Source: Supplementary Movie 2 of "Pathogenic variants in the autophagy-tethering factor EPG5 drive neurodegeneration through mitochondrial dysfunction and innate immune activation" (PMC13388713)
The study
EPG5 is a tethering protein that helps autophagosomes fuse with lysosomes. The authors study mitochondria in skin fibroblasts from patients with EPG5 variants, healthy controls, and neurons derived from patient stem cells.

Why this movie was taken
It follows three mitochondrial signals together in live patient 1 fibroblasts (homozygous EPG5 missense variant p.Gln336Arg) given 10 µM histamine, which raises cytosolic calcium. Companion movies show control cells and patient cells pretreated with a blocker of mitochondrial calcium uptake. Left panel: TMRM (red; dimmer means lower mitochondrial membrane potential) and PicoGreen (green; DNA, including mitochondrial DNA). Right panel: same field, mito-Fura-2 ratio (mitochondrial matrix calcium; blue-to-red scale, 0 to 0.85, higher means more calcium). The boxed lower-left area is not explained in the caption. Single confocal plane, one frame every 12.5 s, printed clock 00:00 to 53:20 (min:s). Methods give about 250 s of baseline before histamine, and FCCP (an uncoupler) at the end; the last frame carries only the histamine label. Scale bar 10 µm.

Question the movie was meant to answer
Do membrane potential, matrix calcium, mitochondrial shape and the position of mitochondrial DNA change after histamine, and if so, when and where?

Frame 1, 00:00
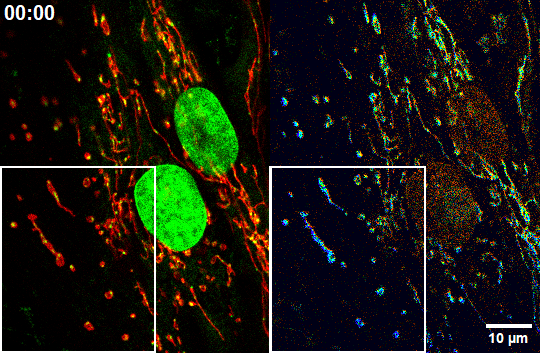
These skin fibroblasts carry an EPG5 variant that may impair autophagosome-lysosome fusion, so damaged mitochondria could be cleared poorly. Mitochondria normally pump protons out of the matrix, and the resulting membrane potential drives ATP synthesis and also pulls in calcium through the uniporter. Histamine generally acts through Gq-coupled receptors and IP3 to release calcium from the ER, often right beside mitochondria. The experiment asks whether these mitochondria take up that calcium safely, or whether they overload, depolarise, change shape and displace their DNA.

At this point, before histamine, the mitochondria are energised: tubules and fragments alike retain TMRM. The population is mixed in shape. Long tubules run along the cell axis beside the two nuclei, while short rods, spheres and small rings lie scattered toward the periphery, so some fragmentation precedes the stimulus. PicoGreen marks both nuclei and small puncta along many mitochondria, consistent with nucleoids still inside them. Matrix calcium is low to moderate, with the lowest mito-Fura-2 ratios in the isolated peripheral mitochondria and higher ones in many perinuclear tubules. The grainy ratio over the nuclei is probably weak, noisy dye signal rather than matrix calcium. One frame cannot show whether the fragmentation comes from EPG5 dysfunction, dye loading or illumination.

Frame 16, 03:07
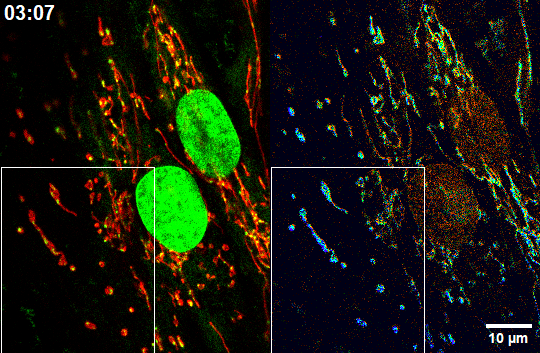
The unstimulated mitochondria keep their charge and calcium balance while the network remodels. Histamine should not yet be present, so this is baseline behaviour. TMRM stays within a few per cent of its starting level in tubules and fragments, meaning proton pumping still matches leak. Mito-Fura-2 shows no sustained or spreading rise: the isolated peripheral mitochondria stay at the low end. Ratios creep up slightly in the thin tubules left of the upper nucleus, so a small drift is already present before any stimulus.

Shape changes are local. A long tubule running from that group down between the two nuclei parts in its upper half between about 00:50 and 01:27; both new ends stay in view and draw apart, so this is probably fission, and it precedes histamine. The ladder-like group loosens into separate strands and rings, while tubules beside the lower nucleus gather into a tangle. Microtubule-based transport probably drives much of this. The peripheral rods barely move. PicoGreen puncta remain on mitochondria, with no clear DNA release; the slightly brighter upper nucleus could reflect dye loading or focus.

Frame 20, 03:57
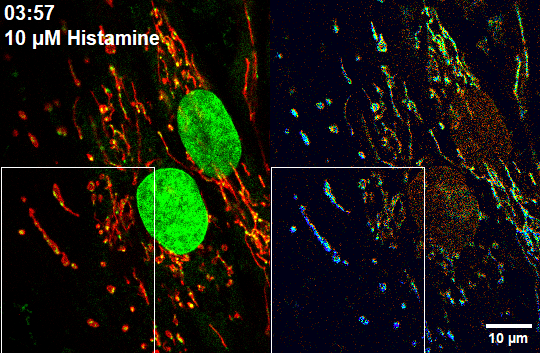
The mitochondria pass through the first ~40 s of labelled histamine without a clear calcium surge or loss of charge. In many other cells, histamine raises matrix calcium within seconds to tens of seconds. Here mito-Fura-2 stays low in the isolated peripheral rods, and the slightly higher ratios in tubules above the upper nucleus do not clearly exceed frame-to-frame noise. Histamine may still be mixing in, or ER release or uniporter uptake may be weak. The label appears at 03:20, earlier than the stated ~250 s baseline, so its exact arrival is uncertain.

TMRM persists in tubules, rods and rings, so any calcium entering has not overwhelmed proton pumping. Thin tubules left of the upper nucleus become sharper, probably by moving into the focal plane rather than gaining potential. The tangle beside the lower nucleus opens into a clearer loop, much like baseline remodelling. PicoGreen puncta remain on mitochondria, so no DNA displacement is evident.

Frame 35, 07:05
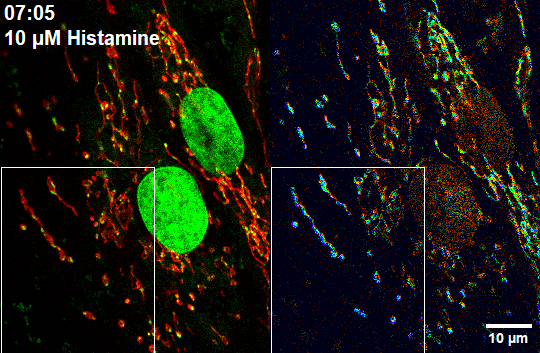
The mitochondria begin to lose charge, slowly and unevenly, from about 04:45, roughly a minute and a half after the histamine label appears. By 07:05 TMRM has fallen 15-20% in the peripheral tubules and in those left of the nuclei, and only slightly in the bundle below the upper nucleus; the bundle above that nucleus holds its level. Mito-Fura-2 and PicoGreen in the same peripheral bodies do not weaken, so leaving the focal plane does not explain it. Leak or ATP-driven proton use may now outrun pumping; a depolarised plasma membrane would also lower TMRM.

Matrix calcium shows no surge. The peripheral ratio edges up from about 0.37 to 0.40, which could be slow uptake or small drift. A brief transient could also have been missed.

Left of the upper nucleus, a thin tubule curls into a hairpin by about 06:00 and keeps that shape, probably through motor pulling along microtubules. The long peripheral tubule drifts outward and looks more beaded, which might be early constriction, but it does not clearly divide. PicoGreen puncta stay along tubules and at some tips, so nucleoids still appear to travel with their mitochondria.

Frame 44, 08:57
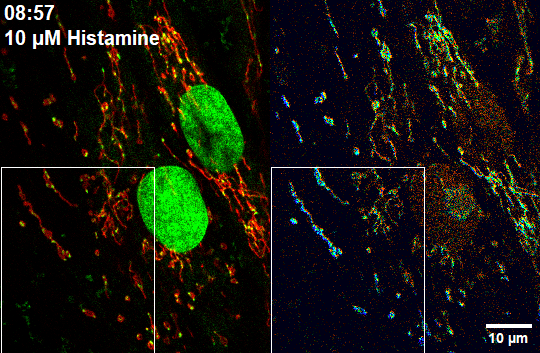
The loss of charge deepens while matrix calcium rises only slightly. By 08:57 TMRM is down by about 30% in the peripheral mitochondria and 25-30% left of the nuclei, and by nearly 20% in the bundle below the upper nucleus; the bundle above it still holds its level. A smooth decline that differs between parts of the same field, with mito-Fura-2 still bright in the periphery, fits partial depolarisation better than focus. It is not the abrupt collapse expected from massive calcium overload. The peripheral ratio has moved from about 0.37 to 0.43, small and gradual; part of it may follow the changing depth described below.

The long beaded tubule keeps its swellings and narrow links without clearly dividing. By 08:45-08:57 a thin tubule reaches sideways from the bundle below the upper nucleus, perhaps pulled out along a microtubule, while the tangle beside the lower nucleus shifts between loops and splayed strands.

The upper nucleus loses PicoGreen signal and shows a deepening groove as tubules appear over its edge. It has probably tilted, folded or shifted relative to the focal plane, rather than lost DNA. Mitochondrial PicoGreen puncta remain on tubules, with no clear nucleoid displacement.

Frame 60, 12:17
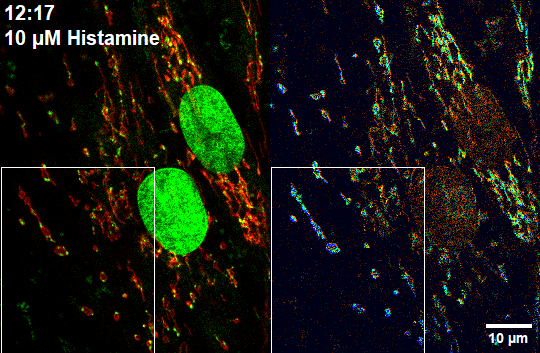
The peripheral mitochondria now divide and round up as they lose charge. The thin tubule beside the long beaded one is continuous at 11:15, has a gap near its middle at 11:27, and by 12:17 its two halves have recoiled apart, the outer stump short and the inner piece compact. Both halves stay in the focal plane and mito-Fura-2 shows the same gap, so this is very probably fission. The end of the long beaded tubule draws into a ring-like body on a neck that thins until no link is clear by about 12:00. In this area the matrix calcium ratio is only slightly above baseline, so no surge precedes the breaks.

TMRM is down by about 40% in the periphery, 30-40% left of the nuclei and 20% in the bundle below the upper nucleus, and is beginning to fall in the bundle above it. The depolarisation is therefore broad but graded, and deepest in the outlying mitochondria.

Between the nuclei, the lower part of the tubule that parted during baseline shortens or leaves the plane by about 10:12. Isolated PicoGreen puncta are seen there, at least one still with TMRM, so they are probably nucleoids in small fragments; DNA release is not shown. The upper nucleus regains PicoGreen, which supports tilt or focus rather than DNA loss.

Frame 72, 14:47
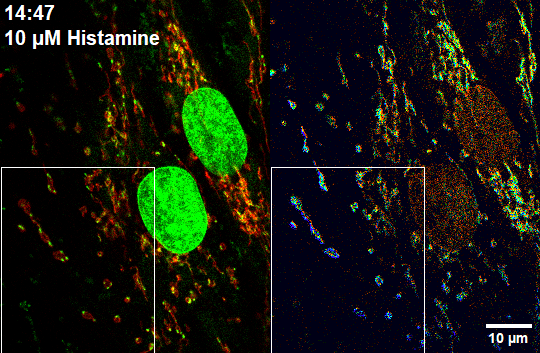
One peripheral mitochondrion switches off its charge and partly recovers it within half a minute. The short rod just above the long beaded tubule loses about 70% of its TMRM between 14:10 and 14:22, then regains half or more of its earlier level by 14:47, with another partial dip at 15:25 still to settle beyond this frame excluded here. Its mito-Fura-2 and its nucleoids stay in place, so it has not left the focal plane. In mouse myotubes, such flickers reflect brief opening of the permeability transition pore and can be provoked by light on TMRM (PMC4244163); either could apply here. Because the matrix dye is retained, a wide and lasting pore is unlikely.

The background loss of charge continues: TMRM is near half its starting level in the periphery and about 60-65% left of the nuclei, while the bundles around the upper nucleus keep 80-90%. No calcium surge accompanies it.

The ring-like end of the long tubule stays rounded and apart from its neighbour. Farther out, a V-shaped fragment becomes two small round bodies between about 13:30 and 14:00, by fission or by rotating out of the plane. The rods and the row slide a few micrometres along the cell axis, perhaps through microtubule transport or cytoplasmic contraction. PicoGreen puncta still sit on mitochondria and at their ends.

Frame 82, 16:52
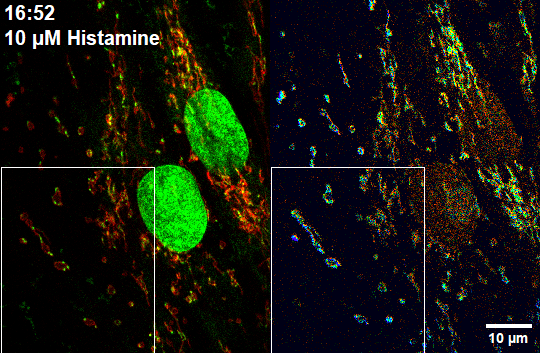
The mitochondria are now near their lowest charge, about 13 minutes after the histamine label appeared. TMRM is about 45% of its starting level in the periphery, 55-65% left of the nuclei and about 70% in the bundle below the upper nucleus; the bundle above it is the least affected. Respiration still supports a reduced potential, as no region loses TMRM outright.

From about 15:50 to 16:15, the outer bodies move to slightly higher mito-Fura-2 ratios, but mitochondria below the lower nucleus and pixels over that nucleus shift at the same time, and the upper nucleus again dims and grooves. A change in sampled depth explains most of this step; slow calcium uptake could still add to it.

The rod that flickered rounds into a ring by about 15:50 after a second partial TMRM dip at 15:25, and stays weakly charged, with PicoGreen puncta on its rim. Rounding thus follows loss of potential in this one mitochondrion, as it does for many mitochondria within 10 minutes of an uncoupler in other cells (PMC5762872). The order suggests, but does not prove, that falling potential helps drive the shape change.

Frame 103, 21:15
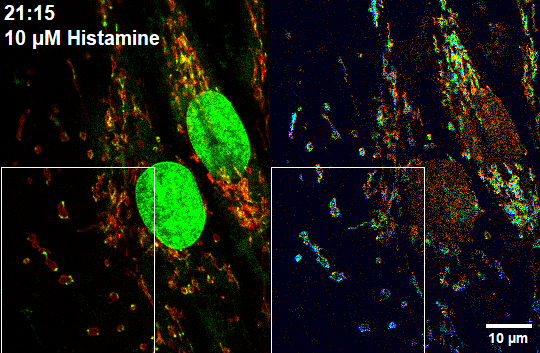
The mitochondria reach their lowest charge at about 17-19 minutes on the clock and then start to recover. By 21:15 TMRM has begun to climb back in every region: from about 44 to 50% of its starting level in the periphery, from 58 to 67% left of the upper nucleus, and from about 70 to 79% in the bundle below it. A signal that recovers cannot be explained by simple bleaching, so respiration is probably regaining ground over leak. Matrix calcium ratios stay slightly raised without building further.

Two mitochondria also make a brief contact. A thin tubule reaches outward from the cluster beside the lower nucleus by about 17:55, while the triangular ring nearby sends out a tail. The two meet at about 18:32-18:45 and are separate again by about 19:00, in TMRM and mito-Fura-2 alike. This resembles a transient fusion attempt, though touching without fusion looks the same.

The long beaded tubule slides several micrometres along the cell axis and becomes shorter and wavier. Farther out, a compact mitochondrion becomes a straight rod by 18:20, by uncurling or turning into the plane. PicoGreen puncta remain at rims and ends of rounded mitochondria, without evident release.

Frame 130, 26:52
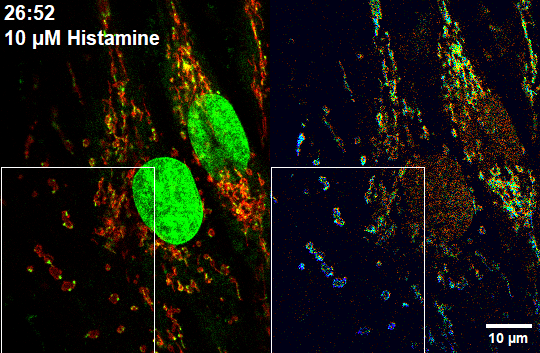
The mitochondria recover charge while keeping their rounded shapes. By 26:52 TMRM is back to about 60% of its starting level in the periphery, nearly 80% left of the nuclei, and close to or above its starting level in the bundles around the upper nucleus, where the mitochondria also pack more closely. Recovery of potential does not restore tubules, so the two are not tightly coupled on this timescale.

The long beaded tubule becomes a row of rounded bodies with narrow or missing links. Incomplete fission, or rounding along a thin tubule, could produce this; confocal resolution cannot show whether the membranes have separated. Below the lower nucleus, too, short rods give way to compact bodies and rings. Mito-Fura-2 in the row drifts back close to its baseline ratio, so any earlier calcium rise there did not persist.

Bright PicoGreen puncta lie at the edges of the bodies and near the links, as if nucleoids were held there while the mitochondrion changed shape; release is not evident. The tubule reaching outward from the cluster beside the lower nucleus withdraws or leaves the plane by about 24:30. The peripheral row slides slightly farther while the lower nucleus shifts the opposite way, probably through cytoskeletal forces.

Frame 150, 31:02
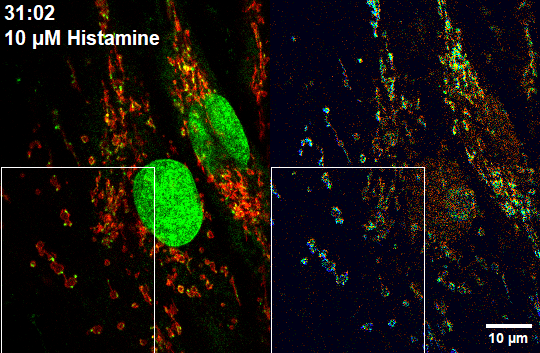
Charge recovery slows toward a plateau, with the outer mitochondria rounded and still short of their starting potential. By 31:02 TMRM is about two-thirds of its initial level in the periphery and about 80-85% left of the nuclei. The outer row shifts to slightly higher mito-Fura-2 ratios, but similar changes appear below the lower nucleus and over part of that nucleus as the upper nucleus deepens its groove, so depth or dye drift is the likelier cause.

A fine TMRM-positive thread joins the body at the far end of the row to its neighbour at 31:02, so that separation is not clearly complete, or the two remain tethered. TMRM outlines the bodies with darker centres, consistent with curled or cup-shaped mitochondria as well as widened ones, and PicoGreen puncta stay at their edges without clear release. Above the row, a short rod bends into a hook by about 28:57 and holds it, so curling contributes to the rounded shapes.

Diffuse PicoGreen has been rising in the upper cell's cytoplasm beside its mitochondria since about 21:00. The dye may be redistributing, or the cell may be thickening or moving through the plane; a diffuse signal cannot show that DNA has escaped.

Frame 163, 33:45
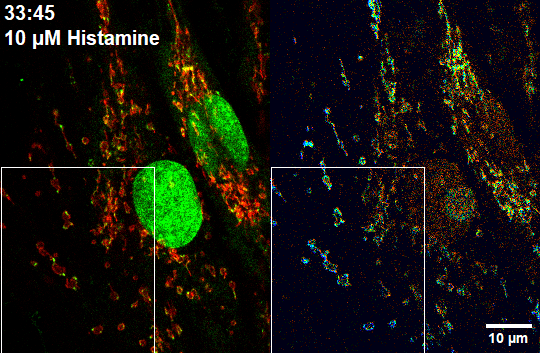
The rounded outer mitochondria hold a steady state: partly recharged, at roughly two-thirds of their starting TMRM, and without progressive calcium loading. Mito-Fura-2 in the peripheral row falls toward its lowest values around 32:30-32:55 and returns to slightly higher ones by 33:45. The ratio patch over the lower nucleus fades and returns at about the same times, so focus or dye drift explains this better than calcium uptake.

Shape still changes locally. The row stays in line with its narrow or missing links, while the rounded body just above it stretches into a longer, two-lobed form, so rounding is partly reversible there. Farther up, an arched mitochondrion keeps its shape until about 32:55, then looks compact by 33:45, through folding or tilting out of the plane.

TMRM is somewhat weaker in both outer bodies and perinuclear bundles at 33:45, as the upper nucleus also dims; focus explains this dip better than a new depolarisation. PicoGreen puncta remain at the edges of the rounded bodies, without evident release.

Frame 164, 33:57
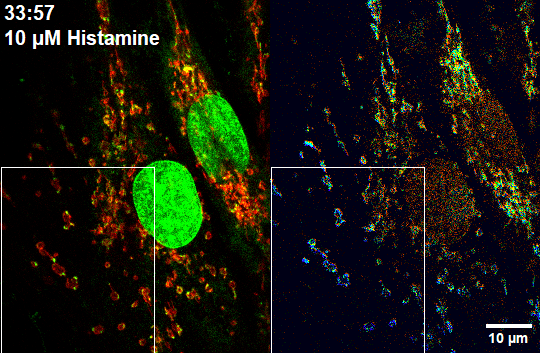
The mitochondria do not measurably change state in these 12 s; the cells seem instead to be sampled at a slightly different depth. The upper nucleus regains PicoGreen across its dim side and its groove softens, while the tubules lying over it fade. The lower nucleus brightens and loses its patch of cooler ratio pixels in the same step. DNA content cannot change that fast, so a focus shift or a small cell movement fits best.

The outer row's mito-Fura-2 falls back toward its lowest values along with that patch, further weakening any case for slow calcium uptake. The arched mitochondrion above the row looks arched again, so the compact form I described at 33:45 was probably tilt or focus, not lasting folding.

The row and the two-lobed body above it keep their swollen shapes, TMRM and edge-lying PicoGreen puncta. Perinuclear bundles hold strong TMRM, so their dimming at 33:45 was not depolarisation. The thin peripheral rods farther up dim together, probably by leaving the plane.

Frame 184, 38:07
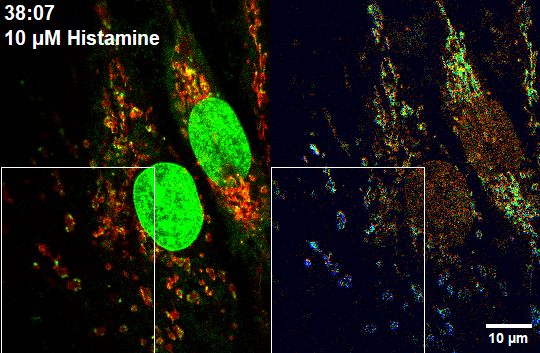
The outer mitochondria keep their partial charge and low calcium, while the row changes shape. Its first body closes from an open ring into a compact form, and from about 35:00 a fine TMRM-positive thread runs from it to the next body. The two therefore appear to remain joined, which favours a stretched or incomplete division there over full separation. TMRM in the row is essentially unchanged, at about two-thirds of its starting level.

Thin rods farther up fade in both TMRM and mito-Fura-2, as they would on leaving the plane, and the upper nucleus loses most of its groove and regains PicoGreen between about 35:25 and 36:02. The sampled depth has therefore changed again, and this fading is no evidence of depolarisation.

The bundle above the upper nucleus becomes brighter in TMRM and, to a lesser degree, in mito-Fura-2, so closer packing contributes; these mitochondria are clearly charged. Diffuse PicoGreen in the surrounding cytoplasm increases further while they remain so, which means it does not follow a collapse of their potential.

The two-lobed body above the row draws back into a compact oval by 38:07, with no visible separation. PicoGreen puncta remain at the edges of rounded bodies, which does not establish DNA release.

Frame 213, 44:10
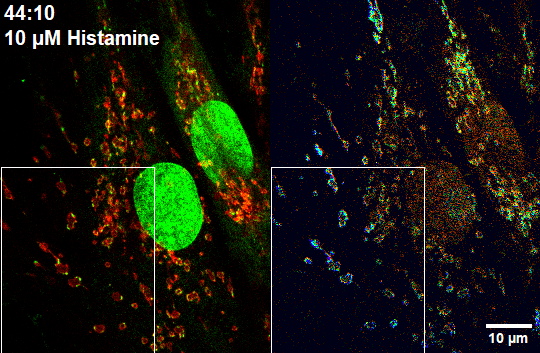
The mitochondria above the upper nucleus lose charge a second time. Their TMRM falls by roughly 30-40% between about 38:45 and 44:10, while mito-Fura-2 in the same bundle falls by only about a fifth and its ratio does not rise. The changing depth contributes, since PicoGreen on these mitochondria weakens too, but partial depolarisation is likely. The bundle at the other pole of the same nucleus changes little, so the loss is local rather than cell-wide. No matrix calcium load accompanies it.

The outer row keeps about two-thirds of its starting TMRM, and the fine thread between its first two bodies persists. Beside and below the lower nucleus, mitochondria are now mostly small rings and short ovals, continuing a rounding already under way. Slightly higher ratios in the outer row come with the returning patch over the lower nucleus, so they do not show calcium loading.

In the outlying cell, one short rod varies strongly in TMRM, nearly vanishing at 43:07 and partly back by 44:10, while its mito-Fura-2 stays bright: unstable potential in a single mitochondrion. PicoGreen puncta stay at rims and ends. The upper cell's diffuse PicoGreen stays high without a clear further rise and does not establish DNA release.

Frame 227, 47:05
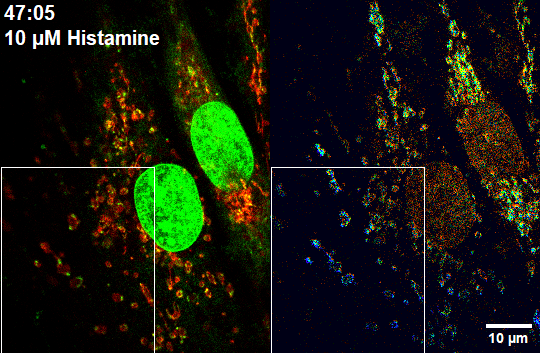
Individual mitochondria abruptly lose their charge while their neighbours keep it. Below the lower nucleus, one ring-shaped mitochondrion drops to about a quarter of its TMRM between 46:15 and 46:27 and stays there at 47:05. At almost the same time, the body at the far end of the outer row falls to about a third of its earlier level, while the row's other bodies stay brighter. Both keep their mito-Fura-2, with no rise in ratio, and their PicoGreen puncta. Adjacent mitochondria do not follow, so this is depolarisation of single mitochondria, not focus or matrix calcium overload. Pore opening is a likely mechanism, perhaps aided by light; retained dye argues against a wide, lasting pore.

The sampled depth does change as well: the upper nucleus fills in with PicoGreen between 46:02 and 46:40, the thin tubule farther up fades, and the lower nucleus loses its patch of cooler ratio pixels. The thread between the row's first two bodies dims in TMRM, but scattered mito-Fura-2 pixels still span part of the gap, so a completed break is not shown.

The bundle above the upper nucleus stays well below its 38-minute TMRM although its mito-Fura-2 has recovered, which favours partial depolarisation there. Long tubules at the far edge of the neighbouring cell remain bright. Diffuse PicoGreen in the upper cell falls slightly.

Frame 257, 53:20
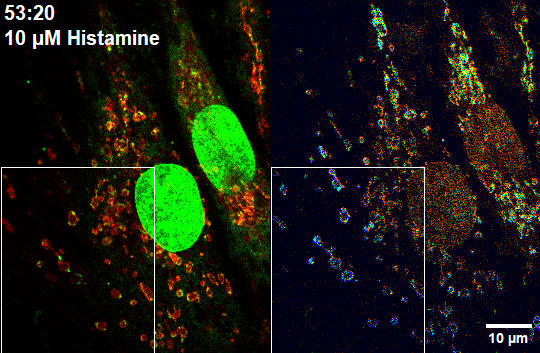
The mitochondria end the movie rounded in many places and unequally charged, with no calcium surge 50 minutes after the histamine label appeared. The body at the far end of the outer row has stayed at about 20-35% of its earlier TMRM since 47:30, while mito-Fura-2 still outlines it and PicoGreen forms an arc on its rim. That is lasting depolarisation of one mitochondrion, and its DNA is still at its edge. The ring below the lower nucleus behaved differently: it regained TMRM abruptly at about 48:20 and is fully bright again, so its loss was a flicker of about two minutes. The bundle above the upper nucleus remains weak in TMRM but clear in mito-Fura-2, whereas tubules at the neighbouring cell's edge are brighter than at the start.

A fine thread again joins the first two bodies of the row. Around the lower nucleus mitochondria are mostly open rings. TMRM and mito-Fura-2 both outline dark centres; a simply swollen matrix should fill with either dye, so doughnut- or cup-shaped mitochondria fit at least as well.

PicoGreen puncta stay mainly at rims, without clear DNA release. No FCCP-like collapse of TMRM is visible across the field, so the movie gives no internal reference for full depolarisation.

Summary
Fibroblast mitochondria pump protons to build a membrane potential, which makes ATP and draws calcium through the uniporter. Histamine should release ER calcium beside them. At 00:00 these mitochondria are charged and already mixed in shape, and one long tubule probably divides during baseline. TMRM is steady until the histamine label (03:20), then falls smoothly from about 04:45. It is lowest at 17-19 min: about 45% of the start in the periphery, 55-65% left of the nuclei and 70% in the bundle below the upper nucleus. It then partly recovers, to two-thirds in the periphery by about 31:00. Mitochondria divide and round during the fall: a thin tubule breaks at 11:15-11:27, and the long beaded tubule is a row of rounded bodies by 26:52. Rounding spreads below the lower nucleus by about 27-34 min and does not reverse as charge returns. Later losses are local: the bundle above the upper nucleus from about 39:00, and single mitochondria that switch off abruptly, one lastingly from about 46:15.

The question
Membrane potential changes clearly: a broad, partial, reversible fall, then local losses. It is not total collapse. Shape also changes clearly, from tubules to fragments, ovals and rings. Matrix calcium shows no surge. Peripheral ratios rise slowly from about 0.37 to 0.43 by 9-12 min, and higher at 16-21 min, but part of this follows depth, and only about 0.02-0.03 remains at matching depths. The upper bundle does not rise. The readout can show a surge: in the control movie, ratios rise sharply within about a minute of the 20 µM label, and the mitochondria stay long and charged. DNA puncta become more evident at rims and ends, but none is shown leaving a mitochondrion; most puncta off mitochondria lie in a faint patch that is present before histamine.

In the control movie, 10 µM histamine brings no comparable smooth TMRM fall, although brightness jumps there. In patient cells with the uniporter blocker, overall TMRM stays within about 10% over 22 min. Both comparisons fit a fall that needs mitochondrial calcium entry, but each is one field, so they do not prove that calcium or EPG5 is the cause. No FCCP reference is visible.

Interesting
1. Single mitochondria lose TMRM on their own: a rod at 14:22 for about 25 s, a ring below the lower nucleus from 46:27 to about 48:20, and the far body of the row from about 46:15 to the end. Each keeps mito-Fura-2, so focus does not explain it. I am confident of the events. Pore flickering is a likely cause, and light on TMRM can provoke it in mouse myotubes (PMC4244163). Test with cyclosporin A, lower light and unstimulated patient cells.

2. Many mitochondria become rings with dark centres in both matrix dyes, after potential has fallen. In uncoupled cells, such rings were mostly indented spheroids rather than true doughnuts (PMC5762872). I am confident of the ring outlines, less so of their three-dimensional form. Test by correlative electron microscopy.

3. Diffuse PicoGreen rises in the upper cell's cytoplasm from about 21:00, is highest near 38-44 min and then declines. It begins before the late TMRM loss in the bundle there, so that loss does not trigger it. Dye redistribution or changing cell thickness could explain it; low confidence in DNA escape. Test by labelling TFAM with an outer-membrane marker and measuring cytosolic mitochondrial DNA.

